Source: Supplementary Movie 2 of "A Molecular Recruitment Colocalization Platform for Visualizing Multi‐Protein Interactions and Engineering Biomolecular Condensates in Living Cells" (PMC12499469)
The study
The authors use dCas9 and SunTag to gather chosen proteins at a repetitive genomic site (near MUC4) in living human HEK293T cells, to study protein interactions and condensates. One such protein is NOS1N, the first 235 amino acids of NOS1.

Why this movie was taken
Quantum dots (QD625, coated with streptavidin) were attached to biotinylated NOS1N carrying a nuclear localization signal, as probes of condensates formed by sfGFP-labelled NOS1N. This is the 561 nm channel alone of Movie 1, which is described as tracking dots inside NOS1N condensates. Red is the quantum dot signal; the condensate channel is not shown, so condensate borders cannot be seen here. Single panel with a grid frame; wide-field imaging in one focal plane. The stated frame interval is 100 ms; the printed clock runs from 0 to 10.262 s over 76 frames (about 0.14 s per frame if evenly spaced). Scale bar 0.5 µm.

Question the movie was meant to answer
How do individual quantum dots move, if at all, over about 10 s?

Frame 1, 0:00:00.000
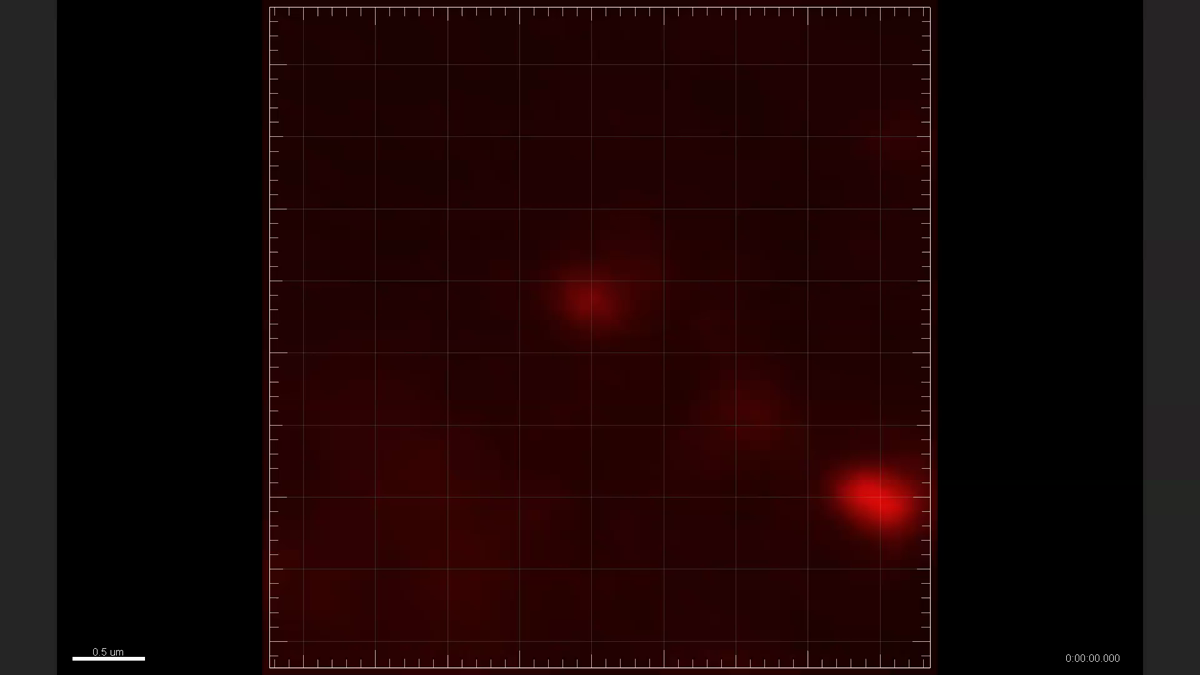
The system is a living HEK293T cell in which NOS1N, the N-terminal 235 residues of NOS1, gathers into condensates. In full-length NOS1 this region carries the PDZ domain and adjoining segment that dock partner proteins. A condensate is held together by many weak, reversible contacts, so its molecules can remain mobile while staying concentrated. Here biotinylated NOS1N with a nuclear localization signal is coupled to streptavidin-coated quantum dots, each a bright particle probably some 15-20 nm across and able to carry several NOS1N copies. Its motion should report how strongly its surroundings hold it. For comparison, inert-coated dots in CHO cell cytosol averaged about 0.1 µm²/s (PMC5940692), roughly 0.6 µm in a second, whereas a viscous or sticky interior, or tethering, would make a dot jitter in place.

At time zero the probes are sparse. One strong source dominates, a weaker one lies about 2.4 µm away, a fainter, broader one sits between them, probably above or below focus, and a fourth, fainter still, lies near the edge of the field. The strongest is elongated, roughly 0.5 µm long, so it may be two or more unresolved dots, a small cluster, or one dot moving during the exposure. In the companion two-channel recording of this field, one NOS1N condensate about 1.5 µm across overlaps the weaker source, its dim margin reaches the one between, and the strongest and the fourth lie outside it. That overlap is in projection, so depth is uncertain, and one frame cannot show mobility.

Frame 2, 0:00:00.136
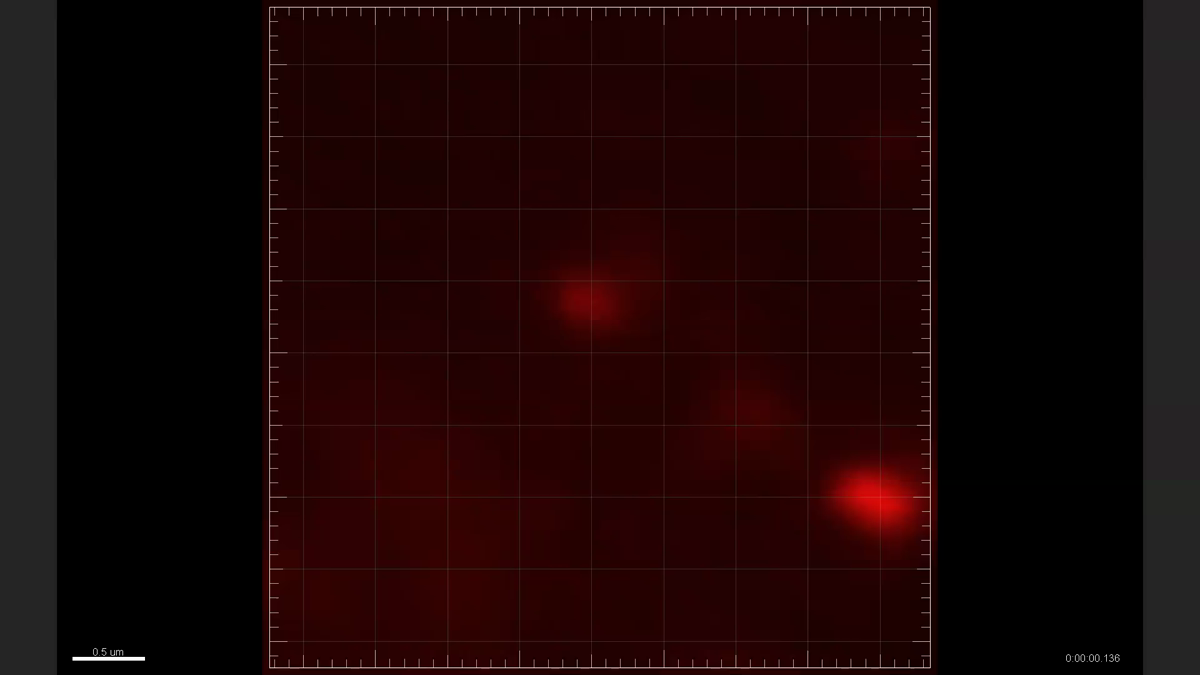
Three of the four quantum dot sources are being held in place: over 0.136 s both brighter sources and the faint one between them keep their positions to within a few tens of nanometres, no more than localization error or slight drift could produce. A dot moving as inert-coated dots do in CHO cytosol, about 0.1 µm²/s and subdiffusive (PMC5940692), would typically have moved about 0.4 µm. Free diffusion is therefore unlikely for these, although one interval is too short to measure mobility. The faintest source, near the edge of the field, behaves differently: it moves about 55 nm relative to the others, more than the error expected for a spot that dim.

The strongest source keeps the same elongation and orientation, which weakens the idea that it is one dot blurred by motion and favours a cluster or closely spaced dots that move little relative to each other. Since it lies outside the visible condensate, contacts within that condensate cannot be what holds it. Streptavidin-driven crosslinking, trapping in a vesicle or nonspecific sticking could. Multivalent NOS1N contacts could hold the weaker source, which overlaps the condensate, but so could any of those.

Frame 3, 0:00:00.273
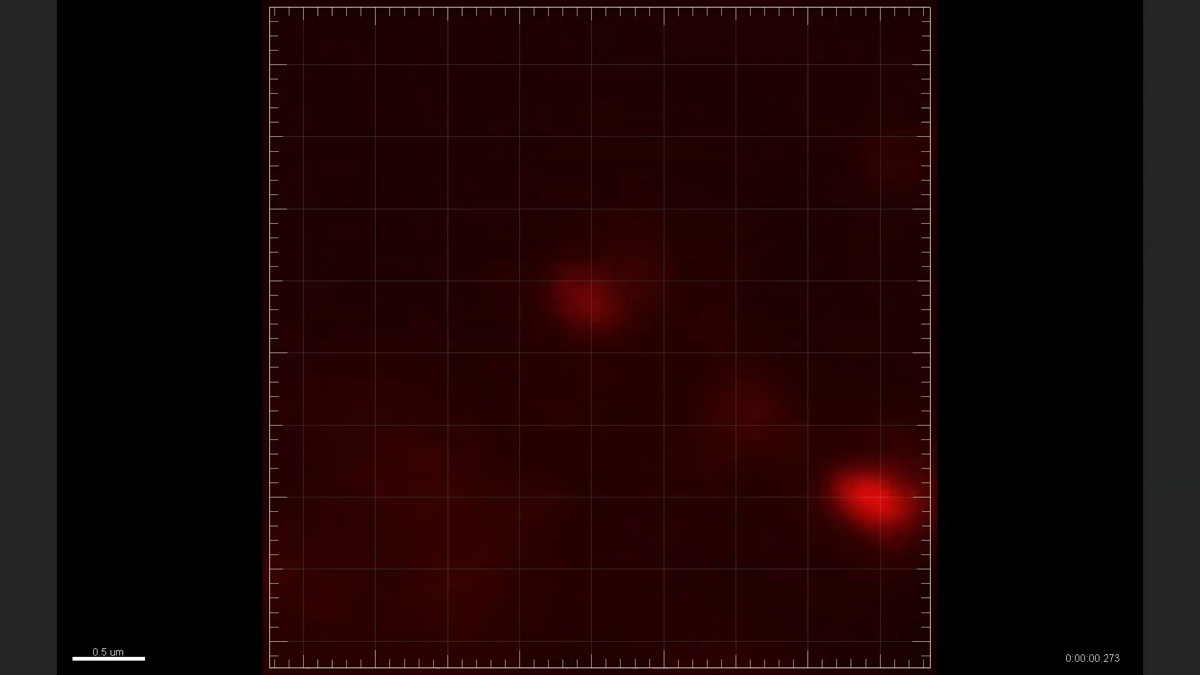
The three brighter quantum dot sources remain confined. Over a second 0.14 s interval the two brightest move by no more than about 20-30 nm, and the faint one between them also stays at its site. Two successive steps this small make free diffusion less likely still, and a slow, constrained jitter fits better. Any shift of the two brightest is slight and roughly in the same direction, so drift of the cell or stage could account for it, and it cannot be credited to motion within a condensate. The faint fourth source near the edge of the field steps again, by about 95 nm relative to the others, so it is held much more loosely.

The weaker source, like the strongest, is longer along one axis, and the two axes are nearly parallel, though the strongest is clearly the more elongated. A shared cause such as optical distortion is therefore plausible for part of the shape, and my preference for a cluster should be held more loosely. Neither source has dimmed abruptly, so there is no blinking step to indicate whether either is a single dot.

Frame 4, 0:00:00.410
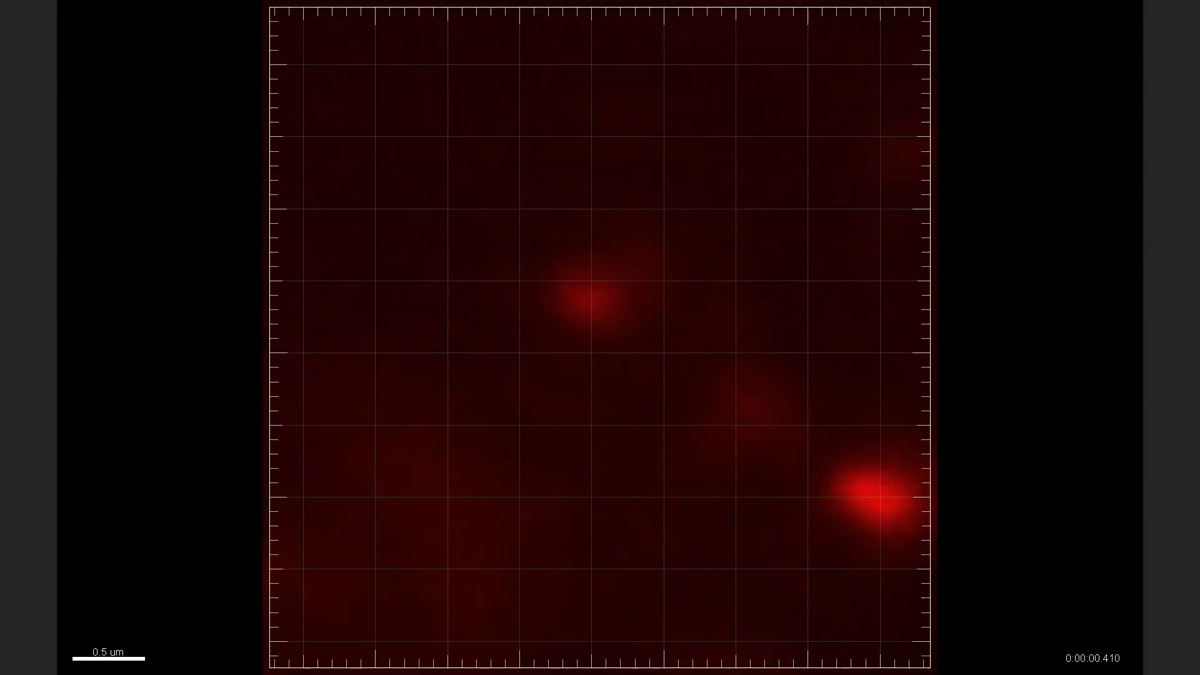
The three brighter quantum dot sources are still held in place. They shift only about 20-40 nm over this interval, all in roughly the same direction, while the spacing between them hardly changes. Independently diffusing particles would not step together, so this small displacement is more likely the cell, its nucleus or the stage moving as a unit than dots exploring a condensate. Any motion of their own is smaller than this and would show best as a change in distance between dots. The faint fourth source, after two larger steps, moves only about 30 nm relative to the others this time.

The weaker and the strongest sources both keep their elongation along nearly the same axis. An optical contribution common to both therefore remains possible, but the strongest is longer in proportion, which still suits several closely spaced, mutually immobile dots there. What holds the sources, whether NOS1N contacts, crosslinking or trapping, remains undetermined.

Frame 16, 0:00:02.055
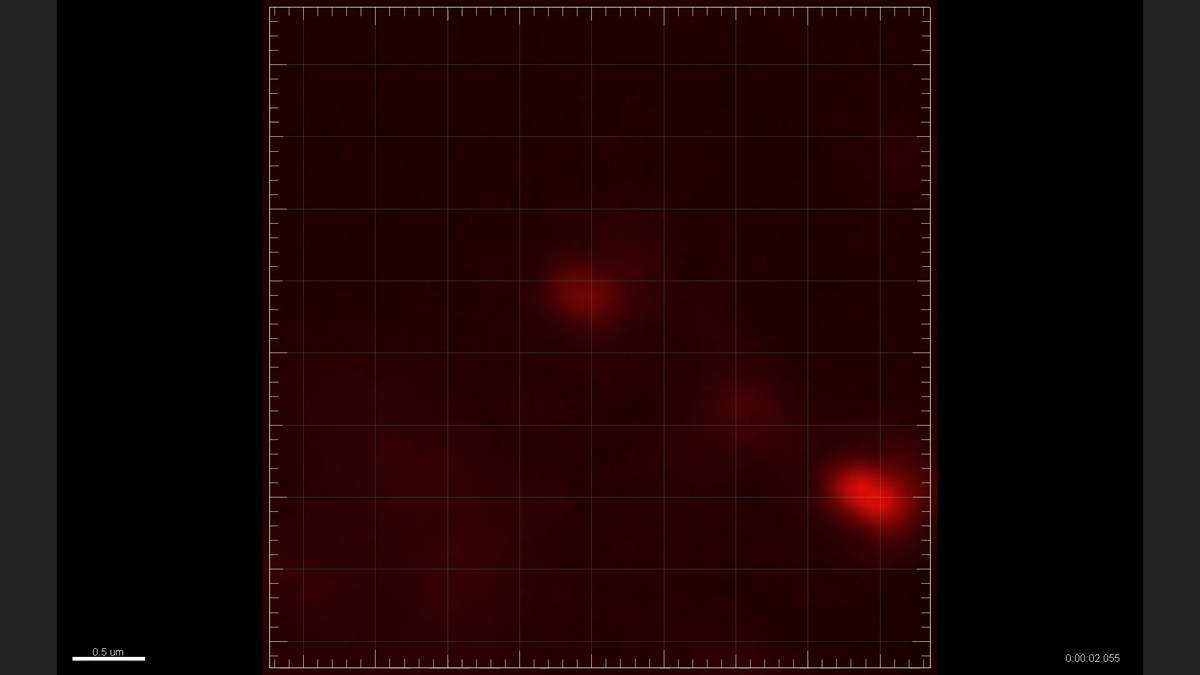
The three brighter quantum dot sources remain trapped over a further 1.6 s, long enough for an unbound probe of this size to move more than half a micrometre at the cytosolic rate. They end about 35-50 nm from where they were, all in roughly the same direction, with the spacing of the two brightest unchanged to within perhaps 30 nm. This shared displacement reverses from frame to frame, so it looks more like vibration of the stage or the whole cell than the steady drift I considered earlier. The faint fourth source, outside the condensate, meanwhile wanders over about 0.2 µm, yet ends only about 40 nm from where this interval began, as a loosely tethered or caged dot would.

Taken as diffusion, so small a relative change between the two brightest would suggest a coefficient of around 10⁻⁴ µm²/s or less, a rough estimate from one interval. That is probably too slow for a dot moving through a freely flowing liquid. A gel-like interior or many simultaneous NOS1N contacts could explain it for the weaker source, which overlaps the condensate; the strongest, outside, needs tethering, aggregation or sticking. The strongest also keeps its elongation and orientation, as expected if closely spaced dots are locked together.

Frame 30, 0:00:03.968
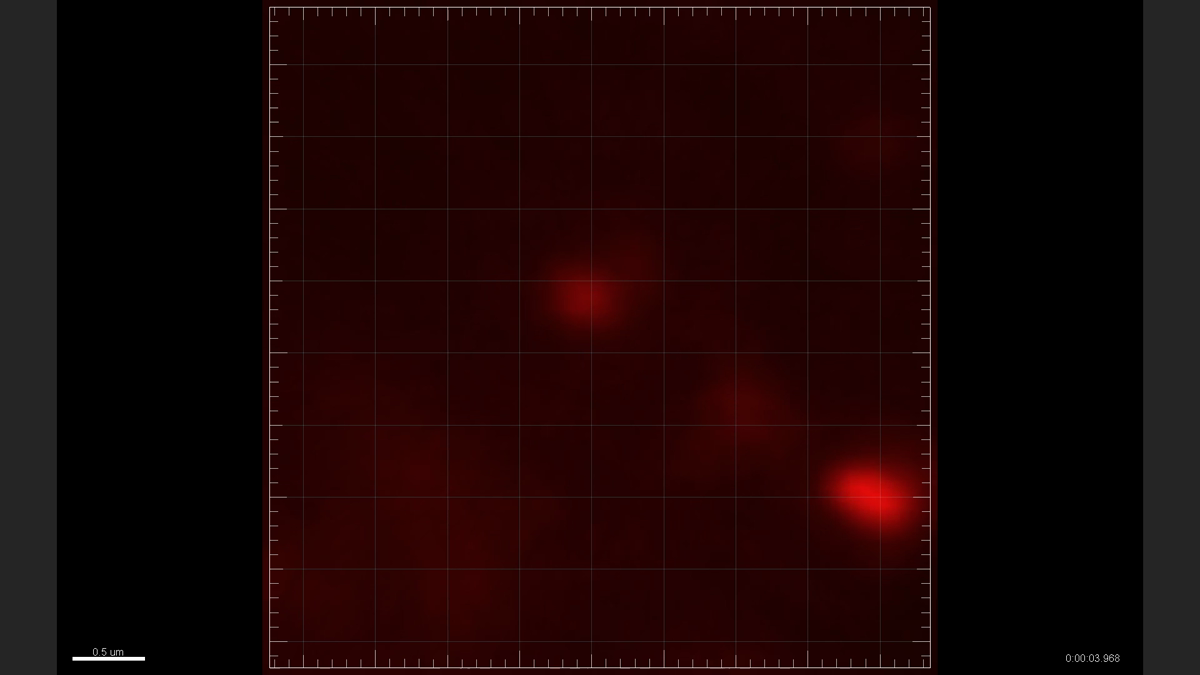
The three brighter quantum dot sources stay locked in place for another 1.9 s. The two brightest remain about 2.4 µm apart, the same spacing as at time zero, and the faint one between them has not left its site. Nearly 4 s into the movie, their relative displacement is still no larger than a few tens of nanometres. Unrestricted diffusion, even if slow, should on average spread the dots further as time passes, so this lack of growth leans toward confinement or tethering. My earlier 10⁻⁴ µm²/s is better read as a rough upper limit, since localization error could account for most of it. A very viscous condensate is not excluded for the weaker source, because slow diffusion could still hide below that limit.

The faint fourth source is not locked. It ranges over about 0.25 µm and ends 0.19 µm from its position at 2 s, relative to the others, so the stillness of the three is not a limit of the imaging. The strongest and weaker sources keep their tilt and proportions to within frame-to-frame variation, so I see no rearrangement of dots within them. Neither shows a lasting loss of brightness that would indicate a dot bleaching or leaving.

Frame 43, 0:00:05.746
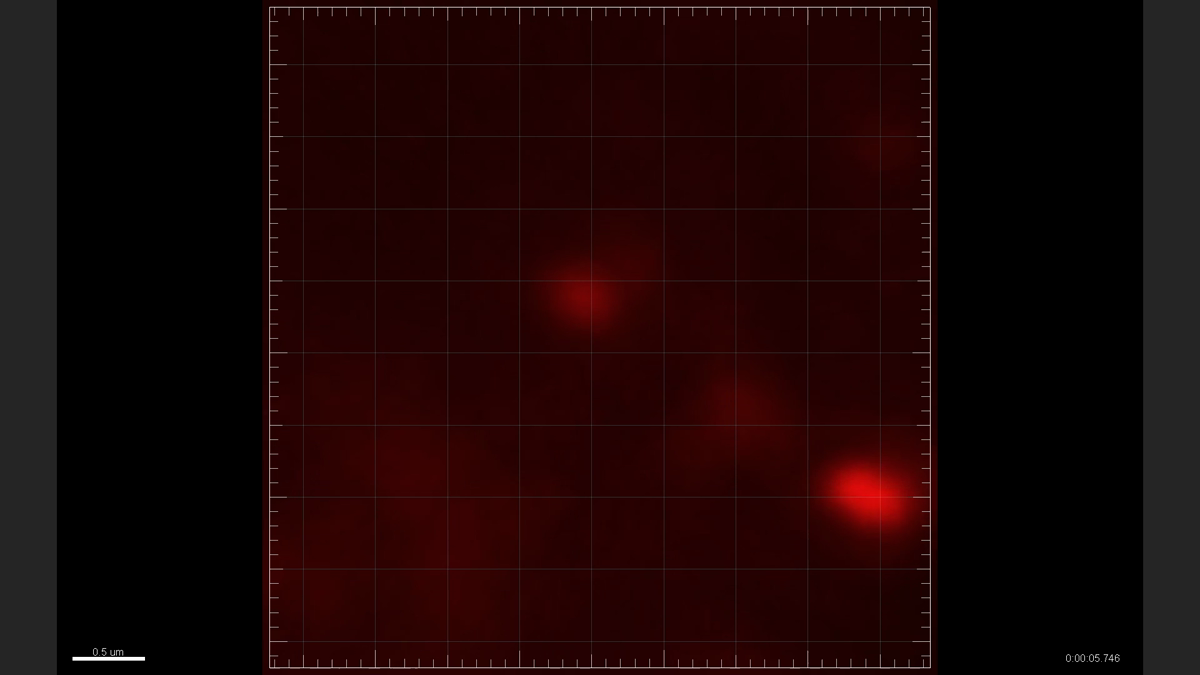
The three brighter quantum dot sources remain held at the same sites for another 1.8 s, with no visible escape, exchange or rearrangement. The two brightest are still about 2.4 µm apart, within a few tens of nanometres, and the faint one between them has not left its place. At the earlier ceiling of 10⁻⁴ µm²/s, two independently diffusing dots would typically have changed their relative position by nearly 70 nm since time zero. The smaller change seen lowers the rough ceiling to a few 10⁻⁵ µm²/s, although one pair is weak statistics. This further favours an elastic or tethered hold over slow viscous flow, whatever supplies it.

The faint fourth source keeps jittering over about 0.15 µm and stays within the same small region, so it too is confined, but far more loosely. Confinement on that scale could be a flexible tether, a cage in the surrounding material, or a vesicle that itself moves.

The strongest source looks slightly broader, but its width varies as much between neighbouring frames, so this is not evidence of its dots separating. The weaker source keeps a faint shoulder on one side, perhaps an out-of-focus neighbour that is equally immobile.

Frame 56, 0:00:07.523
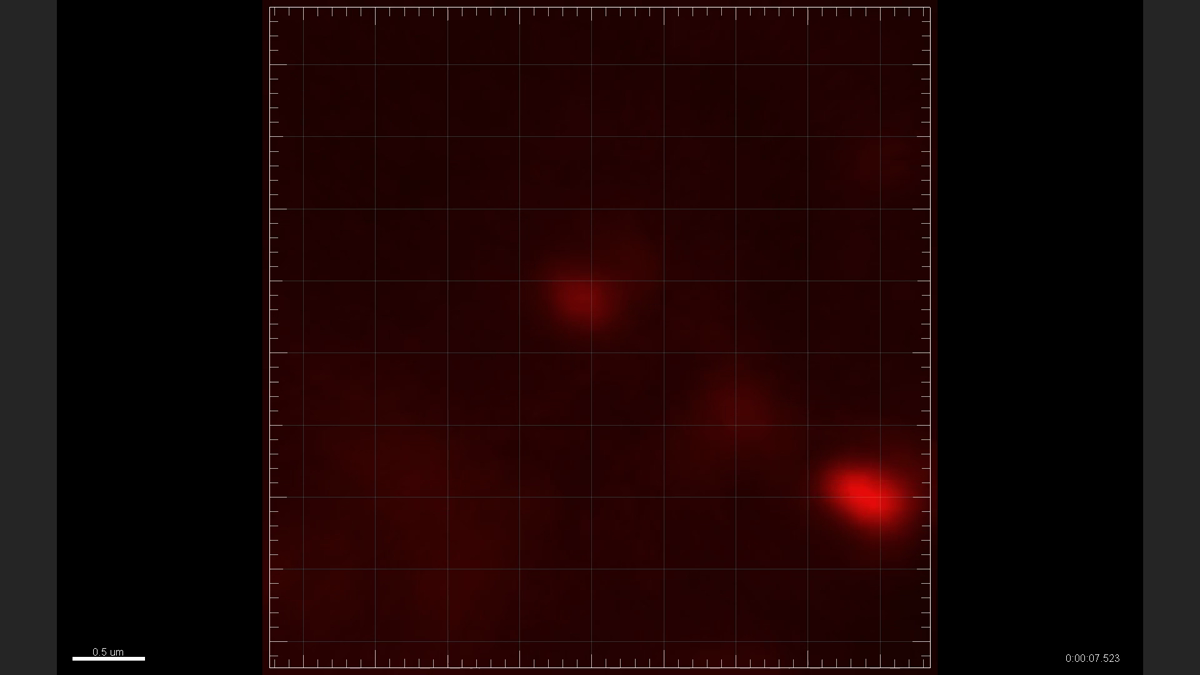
The three brighter quantum dot sources stay trapped for another 1.8 s. The two brightest are still about 2.4 µm apart to within a few tens of nanometres, and the fainter one keeps its site between them. Brightness changes are brief and recover, so there is no sustained sign of a dot bleaching or leaving. The fourth source still jitters over 0.1-0.2 µm.

The hold on the three is stiffer than attachment to ordinary chromatin would predict. In human U2OS cells, a repetitive locus moved with about 4 × 10⁻³ µm²/s, strongly confined, and the MUC4 locus behaved similarly (PMC5424063), which amounts to 0.1-0.2 µm over several seconds. The loose fourth dot moves on that scale; the others do not. Strong crosslinking or sticking to a rigid surface, perhaps even the coverslip, would suit the strongest source outside the condensate, and an arrested condensate is a further possibility for the weaker one overlapping it.

For a single 20 nm particle, a few 10⁻⁵ µm²/s corresponds to an effective viscosity of several hundred Pa·s. Model peptide-DNA condensates measured at about 0.4-37 Pa·s (PMC10871536), so simple flow would need an unusually thick liquid, although a cluster would move more slowly than a single dot.

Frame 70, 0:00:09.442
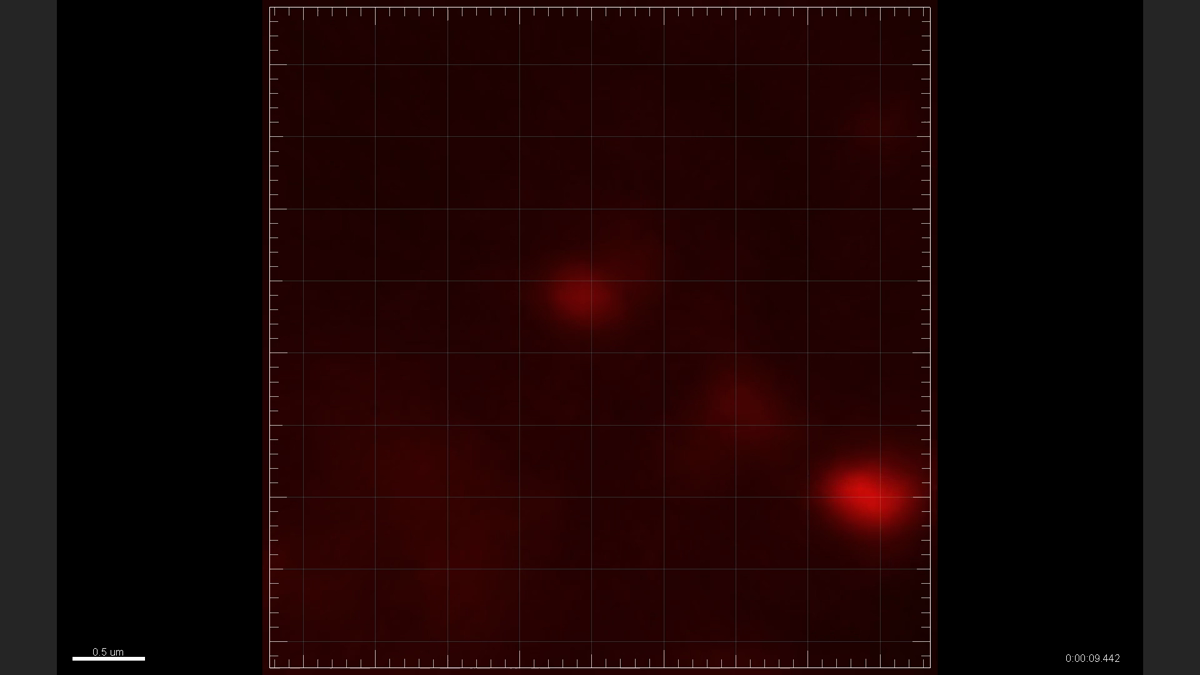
Three of the four quantum dot sources remain locked in place after another 1.9 s. The two brightest are still about 2.4 µm apart, to within a few tens of nanometres, and the faint one between them keeps its site. Almost the whole movie has now passed without escape or lasting separation, which again favours tethering, crosslinking or a very stiff medium.

The fourth, much fainter source near the edge of the field ends about 0.2 µm from where it was at 7.5 s while the others stayed put. It has roughly the size of a single in-focus dot, and static spots that dim would scatter only about 10 nm along each axis, so this is genuine motion. It lies well outside the condensate, so this dot shows loose confinement there, beside a firmly held one.

From about 8.9 s the strongest source is dimmer by roughly 15% at its peak, broader across its short axis and less tilted, while the weaker one has not clearly dimmed. Because the weaker one did not change with it, a focus shift of the whole field is less likely than a small change in depth of this source alone, or in the emission of one dot within a cluster; there is no clean bleaching step.

